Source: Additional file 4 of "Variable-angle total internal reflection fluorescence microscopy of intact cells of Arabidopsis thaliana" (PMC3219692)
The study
The authors ask, by optical calculation and by imaging, whether total internal reflection fluorescence microscopy (TIRFM), which lights only a thin layer near a surface, can be used on intact plant cells despite their cell wall. They film two GFP-tagged proteins at different laser angles.

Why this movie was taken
It is the TIRFM recording of clathrin light chain (CLC), to be compared with a recording at a shallower, sub-critical angle (VAEM). Hypocotyl epidermal cells of an intact 4-day-old seedling expressing CLC-GFP from its own promoter (wild-type Col-0 background) were pressed gently against the cover glass. Single greyscale panel; bright signal is CLC-GFP, a coat protein of clathrin-coated pits and vesicles. 471 nm laser, 100x objective, EM-CCD camera. 300 images, 100 ms exposure, stated interval 50 ms between images (probably about 150 ms per frame, but this is not explicit). 1 pixel = 0.16 µm. No clock or scale bar is printed.

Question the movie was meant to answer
How do the CLC-GFP spots behave over time under this illumination, and is their behaviour similar across the field?

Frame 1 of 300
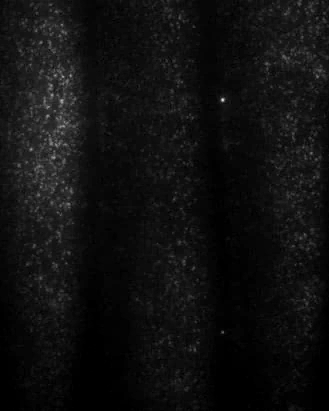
The epidermal cells of this hypocotyl carry clathrin at the outer plasma membrane, where it builds the coats that bend membrane inward and take up cargo such as receptors and transporters. CLC-GFP marks the light chains bound to clathrin heavy chains. In other plant-cell studies, a spot appears as adaptors (AP-2, the TPLATE complex) recruit clathrin, brightens as the coat grows, and disappears after scission and uncoating, typically over some ten to tens of seconds. Clathrin also coats buds on the trans-Golgi network/early endosome, which drifts through the cortical cytoplasm, so a spot is not automatically an endocytic pit. The movie, probably about 45 s long, can test which spots stay put, turn over or travel.

At the start, three elongated neighbouring cells each show a lengthwise band of dense, mostly diffraction-limited CLC-GFP spots, consistent with many coats present at once and at different stages. The dark strips between bands are probably where the outer walls curve away from the glass toward the cell junctions, beyond the thin lit layer. One flanking cell is brightest, which may reflect closer contact or stronger illumination rather than more endocytosis. Two isolated spots in a dark strip cannot yet be assigned to coats; one still frame shows no dynamics.

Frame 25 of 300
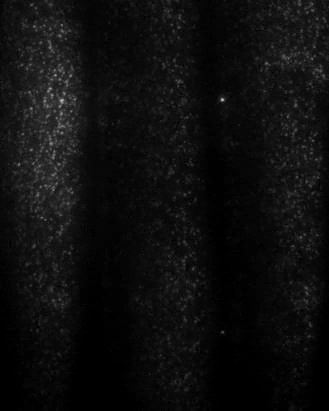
The clathrin coats stay largely anchored at the cell cortex over this interval, about 3.6 s if frames are 150 ms apart. In the brightest cell, several of the strongest CLC-GFP spots hold the same positions throughout, as expected for coats assembling on membrane held close to the wall, and not for trans-Golgi bodies carried by streaming. Dimmer neighbours vary, and at least one distinct spot midway along this cell's band seems to fade into the background. That could be uncoating or inward departure, but loss of a weak signal to noise or bleaching looks the same here.

All three cells keep their dense populations, with no coordinated wave of appearance or loss. A few seconds is shorter than the coat lifetimes reported elsewhere, so limited turnover is expected and does not show that the pits are stalled. The two isolated spots also stay put, which alone does not identify them as coats.

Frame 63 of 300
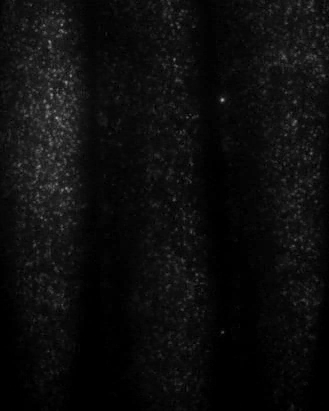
Clathrin coats in the brightest cell are changing one by one while the population as a whole persists, over about 5.7 s if frames are 150 ms apart. The coat with the strongest CLC-GFP signal at the start of this interval keeps its place through most of it, then is much weaker by the end, while a different spot nearby ranks among the brightest. Losing signal without moving sideways fits coat disassembly or a vesicle leaving inward, but these frames cannot separate the two, and noise in such a crowded field could exaggerate the change.

The other two cells also keep dense, mostly stationary populations whose individual spots vary, with no wave or streaming bodies, so behaviour looks broadly similar across cells. The two isolated spots stay fixed and nearly steady. This argues against a large focus or illumination shift, and makes a stable fluorescent particle more plausible for them than a turning-over coat.

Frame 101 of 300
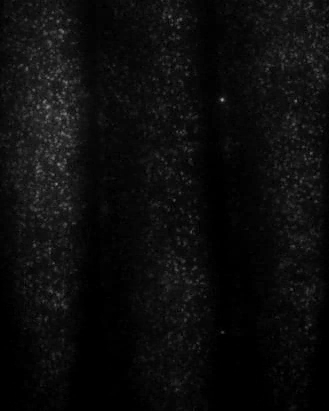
Coats in all three cells now gain or lose clathrin in place, so the steady population is probably a balance of separate assembly and loss events. In the brightest cell, one close pair of CLC-GFP spots weakens within the first 1.5 s or so (at 150 ms per frame), but one of the two partly recovers, so it is not a clear loss. Farther down, a second close pair stays strong for most of the interval (about 5.7 s) and then fades near its end without sideways travel, which fits uncoating or inward departure. Higher in the same cell, another spot becomes more prominent and then stays near the same place for several seconds, longer than frame-to-frame noise should last. That fits a growing coat, though membrane moving closer to the glass could also brighten it.

In the other flanking cell, a spot in a sparsely populated patch, where crowding is less of a concern, is already visible at the start, strengthens over about 3 s and is still prominent at the end. In the middle cell, a spot stands out only in the last second; its fate is open. The two isolated spots remain fixed and outlast these changes, further favouring stable particles over ordinary coats.

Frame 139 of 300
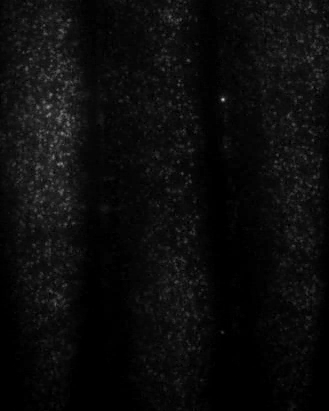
Two coats in the brightest cell probably gain clathrin and then keep it, while a coat in the other flanking cell loses it, so assembly, persistence and loss run side by side. One CLC-GFP spot in the upper part of the brightest cell strengthens over the first 2-3 s (at 150 ms per frame) and is still among the strongest at the end. A second, farther down the same cell, becomes prominent within about 2 s and also stays, later looking like a close pair. Neither moves sideways noticeably, which favours pits anchored in the plasma membrane over drifting trans-Golgi bodies, although local membrane approach toward the glass could also raise the signal.

These spots brighten while many neighbours do not, so a cell-wide illumination change is a poor explanation. Their full lifetimes remain unknown because neither is seen to disappear. In the dimmer flanking cell, the spot in the sparse patch falls to about half within 2 s after roughly 7 s of prominence, again in place. The middle cell's recently strengthened spot holds, and the two isolated spots persist.

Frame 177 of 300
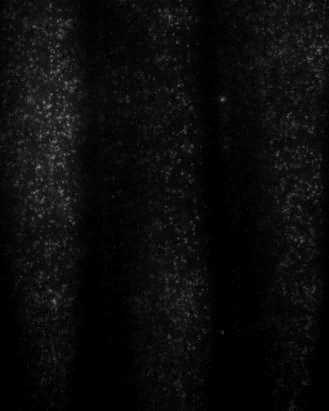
Coats at the cortex of the brightest cell now show different persistence, with some holding their clathrin while others lose part of it or begin to gain. Of the two that strengthened earlier, the upper keeps a clear CLC-GFP spot in the same place throughout, while the lower, pair-like one weakens by roughly a quarter but is still there at the end. Farther down, another spot becomes prominent about halfway through, stays roughly a second, then fades. If real, that is brief for a complete endocytic event and could be an abortive coat, a passing vesicle or noise. Lower still, a patch about doubles its signal over the last 2 s or so, as expected if clathrin is being added there.

Between this cell and the middle one, a faint, blurred body fades within about 3 s without evident drift. It may be a deeper trans-Golgi compartment moving out of the lit layer, but its identity is a guess.

The upper isolated spot flickers around a steady level, then drops to less than half in about the last 2 s without moving, while the lower one keeps its signal. The middle cell's strengthened spot also persists. A field-wide focus change would have dimmed these together.

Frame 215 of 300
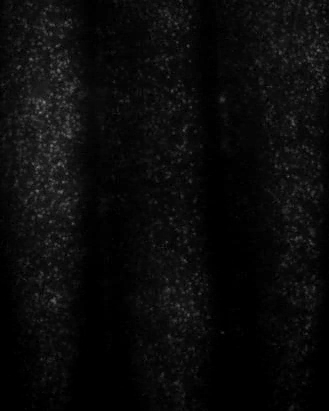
Two coats that had held their clathrin for many seconds now lose it, one in the brightest cell and one in the middle cell, over about 5.7 s at 150 ms per frame. In the brightest cell, the upper coat that strengthened earlier keeps its CLC-GFP signal for the first second or so, then fades over about 3 s without sideways travel. In the middle cell, a spot that had been prominent for about 15 s drops to background within roughly 1 s, just past the middle of the interval. Both fit uncoating or inward departure, and 15 s is within the range reported for plant clathrin foci, although productive events in hypocotyl cells are put nearer 35 s [PMC11361644].

Lower in the brightest cell, the recently strengthened patch remains throughout, so coats are not lost in step. It is clearly broader than most single spots, so it may be several coats close together. On the middle cell's sparse flank, a small cluster also stays in place, though one member weakens late.

The upper isolated spot dims and spreads to about three times its earlier area, then only partly recovers, while the lower one stays compact. That weakens my stable-particle reading for the upper spot: it may be an object shifting in depth, perhaps a trans-Golgi body, though this is a guess. No wave or streaming appears in any cell.

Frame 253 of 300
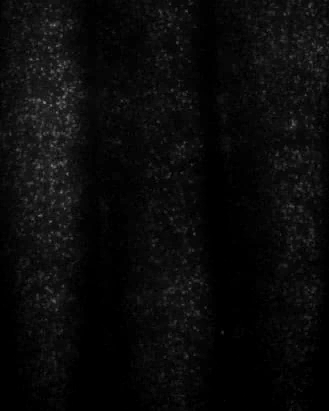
Clathrin builds up at some sites and leaves others, while coverage of the cortex as a whole hardly changes, over about 5.7 s at 150 ms per frame. In the brightest cell, the second coat that strengthened earlier, the pair-like one, finally loses roughly 40% of its CLC-GFP signal in place, several seconds after its upper neighbour did. In the same cell the broad lower patch is still there but weaker, now after roughly 11 s. In the dimmer flanking cell, a spot in its upper half strengthens about one and a half times over the last 3 s without moving. It had been as strong earlier in the movie, so this is either clathrin returning to a site already in use or the same structure moving nearer the glass.

Part of the middle cell's small flank cluster remains, while a spot near that cell's other end fades to background within about 3 s. Losses and gains therefore occur in all three cells without a common time.

The upper isolated spot flickers, then blurs and almost vanishes, while the lower one stays compact. A field-wide focus shift is therefore unlikely; the upper object has probably moved deeper, which further weakens the stable-particle reading. No wave or streaming bodies are seen.

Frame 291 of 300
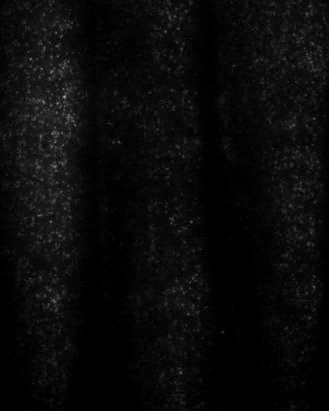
Clathrin coats keep exchanging one by one to the end, with gains and losses side by side in the same cell. In the upper part of the brightest cell, one CLC-GFP spot stays prominent for the first 4 s or more (at 150 ms per frame), then weakens in place without vanishing, while a separate spot nearby about doubles and ends as the brightest. Opposite changes so close together argue against bleaching or focus drift alone. On the middle cell's sparse flank, a small group also brightens and holds for several seconds, as expected for growing coats, though membrane approach remains possible.

The dimmer cell's strengthened spot peaks after about 2 s, then loses about a third of its signal and stays visible, so it is a fluctuation at a persisting site rather than a complete coat cycle. The brightest cell's lower patch persists, now for about 17 s; that need not be one coat.

The upper isolated object does not recover: it stays broad and weakens further toward background, while the lower stays compact. Qualitatively, all three cells show mostly anchored, unsynchronised turnover; coat lifetimes would need tracking.

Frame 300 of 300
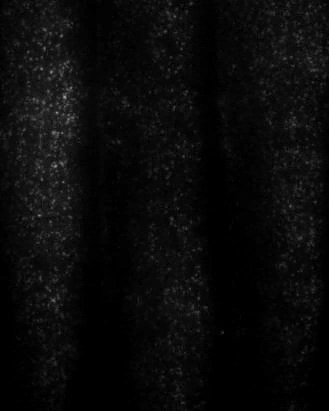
The clathrin population hardly changes in this last interval, only about 1.4 s at 150 ms per frame, which is too short for most coats to complete a cycle. In the upper part of the brightest cell, the coat that had just strengthened holds its CLC-GFP signal in the same place in every frame. Slightly farther down, a close pair becomes somewhat clearer and stays so, which could be clathrin being added or membrane moving nearer the glass. That cell's long-lived lower patch is also still present, so whether it is one coat or several close together, clathrin at that site outlasts the movie. A small pair on the middle cell's sparse flank stays put with little change beyond flicker.

The upper isolated object is now a diffuse trace close to background while the lower stays compact, so neither can be securely called a coat.

Across the movie, all three cells show anchored, unsynchronised spots and replace much of their spot pattern within some 15-25 s. The behaviour looks similar between cells despite their different brightness, but comparing coat lifetimes would need tracking.

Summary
Clathrin assembles into coats at the plasma membrane, where it helps bend membrane inward for endocytosis. In other plant work, coats recruit clathrin, grow, then lose it after scission, with mean lifetimes from about 10 s for all CLC foci in roots [PMC5401915] to about 35 s for productive events in hypocotyl cells [PMC11361644]. Here, three neighbouring epidermal cells kept dense CLC-GFP spots at the outer cortex for about 45 s (at 150 ms per frame), while individual spots strengthened or weakened in place. In the brightest cell, an early strong spot had faded by about 9 s. Two others strengthened at about 15-18 s; the upper was lost at about 28-30 s, the lower weakened and was mostly gone by about 36 s. In the middle cell, one coat appeared at about 14 s and was lost at about 30 s. The population therefore probably balances separate gains and losses, with no wave of turnover and no streaming bodies seen. Signal fell by about 30% in each cell, probably mainly through bleaching. Fading in place fits uncoating or inward departure, but scission was not resolved.

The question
The movie answers much of it. Of the spots that could be followed for about 2 s or more, nearly all stayed within 0.5 µm of where they were first seen, and they changed strength independently: frames 101-215 show gains followed by losses at different times, and frames 253-291 show opposite changes close together. All three cells replaced their spot patterns gradually, half of the pattern similarity being lost in roughly 15-18 s in the middle and brightest cells and about 25 s in the dimmer flanking cell. Behaviour is thus similar in kind, though one recording cannot show whether the slower flank is biological. The two isolated spots were exceptions: the upper became diffuse and had nearly vanished by frame 253, while the lower stayed compact. Crowding, uncertain timing and a movie barely longer than one productive event prevent lifetime comparisons. The separate VAEM recording shows larger bright bodies over a hazier background, scarce here, but it is a different field, so cell differences may contribute.

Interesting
1. Persistence differs within one cell: clathrin at a lower site lasted at least about 18 s, while another spot was prominent for roughly a second. The long-lived patch is broader than most single spots, so it may be neighbouring or successive coats rather than one; the brief one may be abortive. Confidence is moderate for the difference, low for the cause. Tracking CLC-GFP with a tagged TPLATE or AP-2 subunit and a dynamin-related protein would test this.

2. The upper isolated object held its level for about 25 s, then dimmed over about 3-4 s while spreading to three to five times its area; the lower stayed compact. Bleaching alone would not broaden it, so it probably moved in depth, perhaps as a trans-Golgi compartment or a loose particle. A similar compact spot persists in a dark strip of the PHOT1-GFP recording, so such spots need not contain CLC. The different behaviour is secure; the identity is a guess. A trans-Golgi marker, a seedling without GFP and alternating illumination angles would help.

3. The middle cell's spots are sparser on one flank. This probably reflects wall curvature or tilted contact, but clathrin could be unevenly distributed. Confidence in a biological cause is low. Imaging a uniform membrane marker, or remounting the cell at another tilt, would separate these.

